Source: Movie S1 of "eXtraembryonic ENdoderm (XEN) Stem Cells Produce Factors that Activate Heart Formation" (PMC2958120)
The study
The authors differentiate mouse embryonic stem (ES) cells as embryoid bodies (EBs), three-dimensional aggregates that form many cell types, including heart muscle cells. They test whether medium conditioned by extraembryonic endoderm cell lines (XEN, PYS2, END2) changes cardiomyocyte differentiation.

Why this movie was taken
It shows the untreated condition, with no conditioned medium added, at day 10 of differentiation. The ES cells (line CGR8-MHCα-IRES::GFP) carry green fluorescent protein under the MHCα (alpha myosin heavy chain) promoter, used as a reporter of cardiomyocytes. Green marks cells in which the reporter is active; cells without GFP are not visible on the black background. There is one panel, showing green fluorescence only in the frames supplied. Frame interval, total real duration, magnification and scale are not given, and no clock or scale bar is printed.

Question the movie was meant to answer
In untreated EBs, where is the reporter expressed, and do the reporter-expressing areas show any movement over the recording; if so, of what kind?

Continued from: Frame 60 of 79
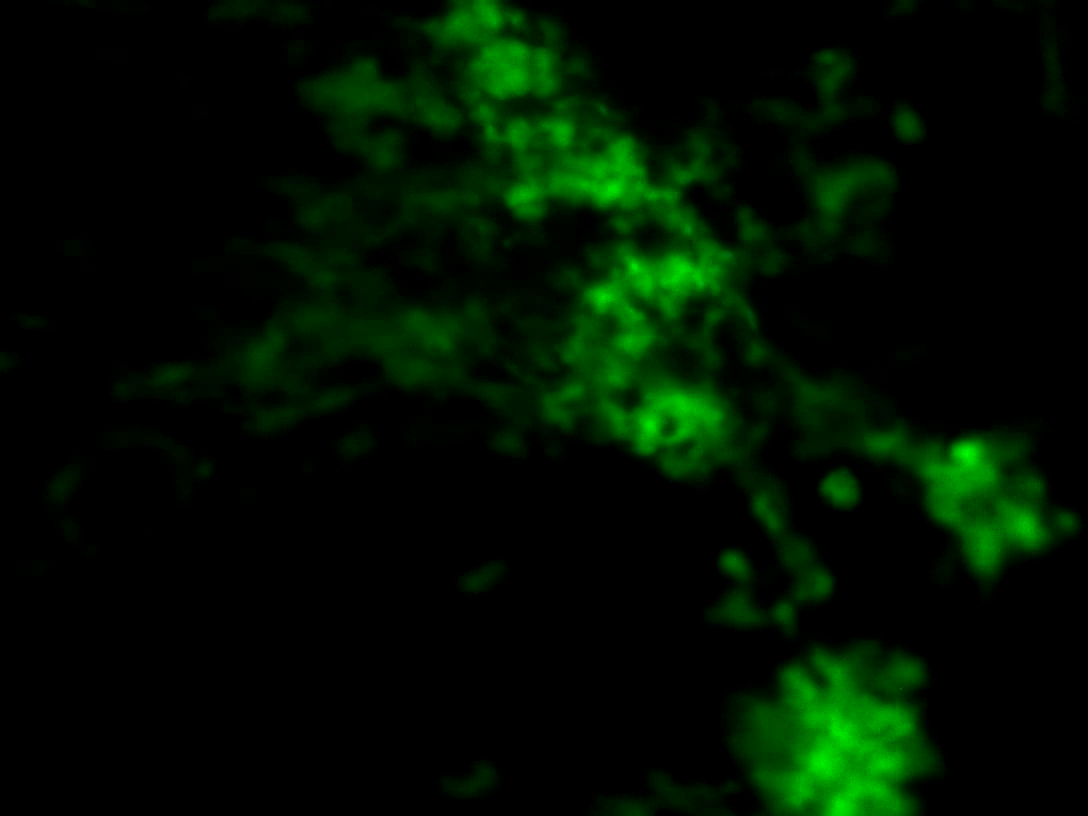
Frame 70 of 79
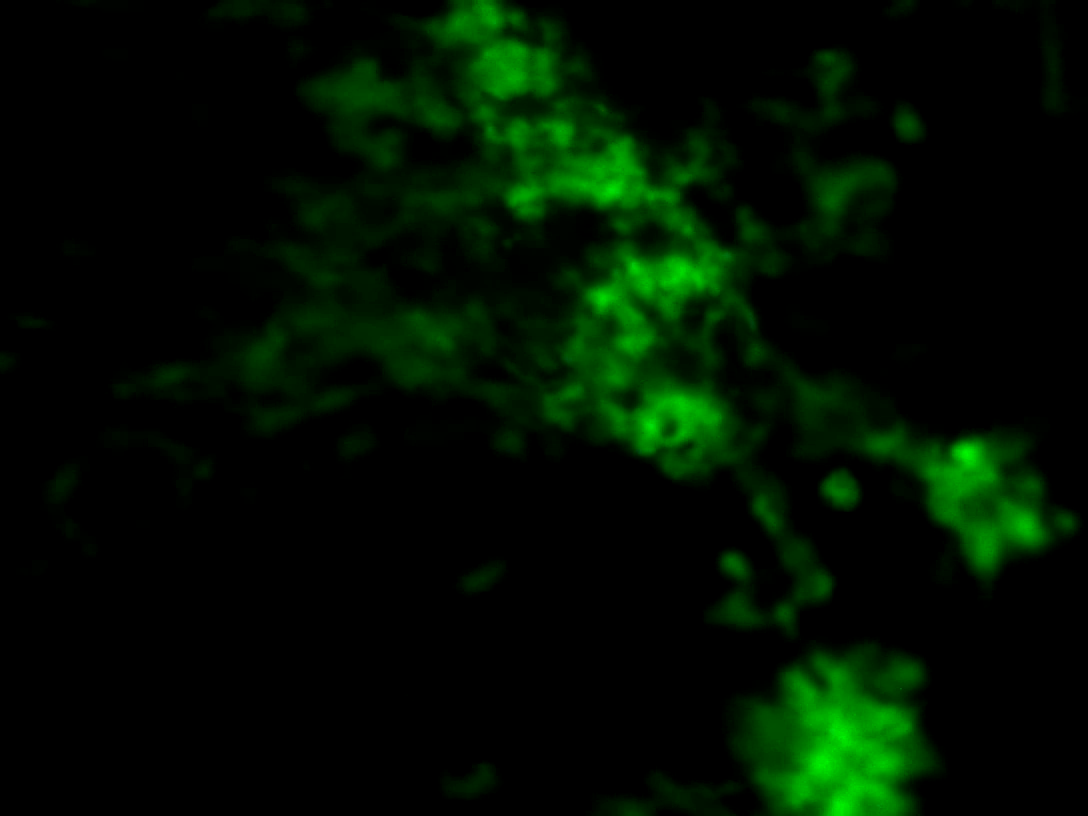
The tissue is again part-way through a beat at frame 70. The large cluster is tightened by about 4% of its visible area, with its upper margin drawn in and the strand's free end shifted toward it, while the bridged cluster is already reopening. The bridged cluster had tightened most at frame 69. A full beat with both clusters contracted falls at frame 64, so the five-frame rhythm continues.

Shape and spacing therefore differ clearly from frame 60, although the layout is the same. The large cluster's delay persists, which argues that the two clusters are linked: independent pacemakers would be expected to drift relative to one another over so many beats. The link could be electrical, through reporter-negative cells, or mechanical. Reopening between beats makes sustained contracture unlikely, and no region shows lasting deformation. The reporter reports neither calcium nor voltage, so the contraction itself is seen here but its trigger is not.

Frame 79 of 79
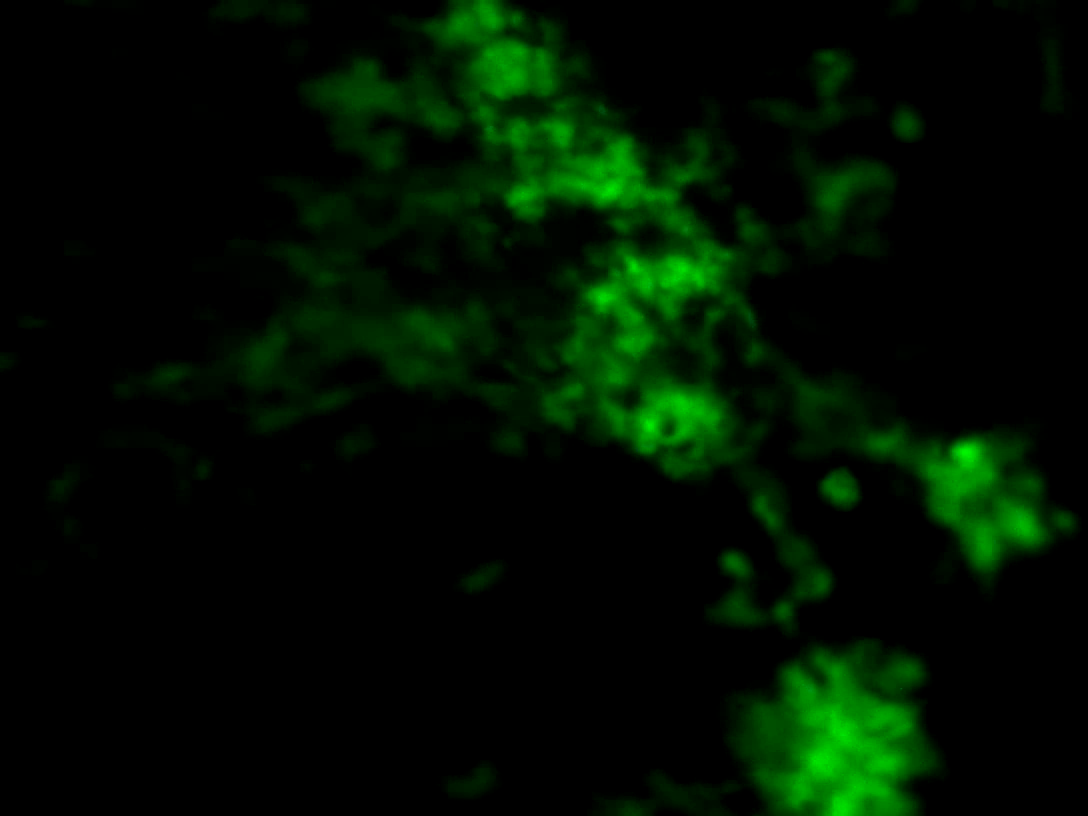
The recording ends at the start of another contraction. At frame 79 the bridged cluster's lower lobe is drawn in and the sheet has begun to slide toward the tract, while the large cluster and the strand's free end are still at their relaxed positions. Between frames 70 and 79 the large cluster first reopened, then tightened again with the beat at frames 74–75, in which the bridged cluster once more shortened first, and reopened before frame 79. The five-frame interval holds to the end.

Overall, untreated cells activate the MHCα promoter in a patchy tract, sheet, strand and separate clusters, and this tissue beats rhythmically throughout. Shortening is greatest in the two clusters; the lower tract shortens less, and the sheet mainly slides. That gradient could reflect differences in myofibril maturity, in how firmly each part is anchored, or in the amount of contractile tissue out of view. The constant order of regions favours a linked system in which the large cluster follows. The pacemaker's position, the kind of link, and the rate in beats per minute remain unresolved.

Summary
By day 10, untreated embryoid bodies have made reporter-positive cells without added extraembryonic endoderm medium, forming a patchy tract, a faint sheet, a strand and two compact clusters. This tissue beats throughout the recording. The opening frames 1–2 catch one beat; further beats fall at frames 5–6, 10, 14, 18, 22, 26, 30 and 34–35, then 39–40, 44–45, 49–50, 54–55, 59, 64, 69–70, 74–75 and 79, where the last one is only beginning. Each recovers within about one or two frames. At well-sampled peaks the bridged cluster loses about 5–8% of its visible area and the large cluster about 4–6%; the lower tract shortens by about 1–3%, and the sheet mainly slides toward the tract.

The regions do not move all at once. Whenever a beat spans two frames, the bridged cluster, sheet and upper tract move first, and the large cluster and the strand's end follow.

Presumably, calcium release lets myosin pull on actin, and calcium reuptake plus elastic recoil restores the shape. The clusters brighten by only about 1–3% in a beat, which fits GFP-filled tissue bunching together or a slight focus change, not calcium. The layout stays constant, without visible migration or lasting shortening; the reporter signal dims slowly by about 5% in the clusters and tract, probably through bleaching.

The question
The movie answers the question clearly for location and for the kind of movement. The reporter marks a tract, sheet, strand, scattered cells and two compact clusters (frame 1). These areas show rhythmic, reversible, coordinated contraction, consistent with spontaneous beating: compare the relaxed frames 3, 8 and 57 with the contracted frames 6, 14 and 59. Nearly all the reporter-positive tissue moves, including the tract and sheet, while a small distant patch stays still, so this is not drift. Movement alone does not show which cells pull and which are carried. Beats per minute and force cannot be judged without a time scale. The movie of embryoid bodies treated with XEN-conditioned medium also shows repeated tissue-wide movement, about every 26 frames, but without a known frame interval for either movie the rates cannot be compared.

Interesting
1. The beat interval lengthens from about four frames (6–34) to about five (34–79). Pacemaking may have slowed through cooling, light exposure or drifting ion-channel activity. I am confident of the change in frames, but not of its cause; uneven acquisition or undersampling could mimic it. Fast, time-stamped imaging at controlled temperature and light dose would test this.

2. The two clusters shorten much more than the tract, and the sheet shifts without clearly shrinking. Contractile maturity may vary among reporter-positive cells, or the tract may be better anchored while the sheet is towed. The difference is clear; the reason is a guess. Calcium imaging, sarcomere staining and cutting the bridge or the sheet's edge would separate these.

3. The large cluster starts later than the bridged cluster, and the order never reverses (frames 1–2, 5–6, 54–55, 74–75). Beats that stay in step over the whole movie suggest a link. In cultured networks, fibroblasts can connect heart muscle cells electrically, with slower propagation as more of them lie in between (PMC3123623), and heart-cell aggregates may also communicate mechanically (PMC8313529). I am confident of the order, but not of the route. The large cluster bulges very slightly toward the tract just before it tightens (frame 5), which hints at a passive pull. Two-site voltage imaging, gap-junction block and blebbistatin would distinguish electrical from mechanical coupling.

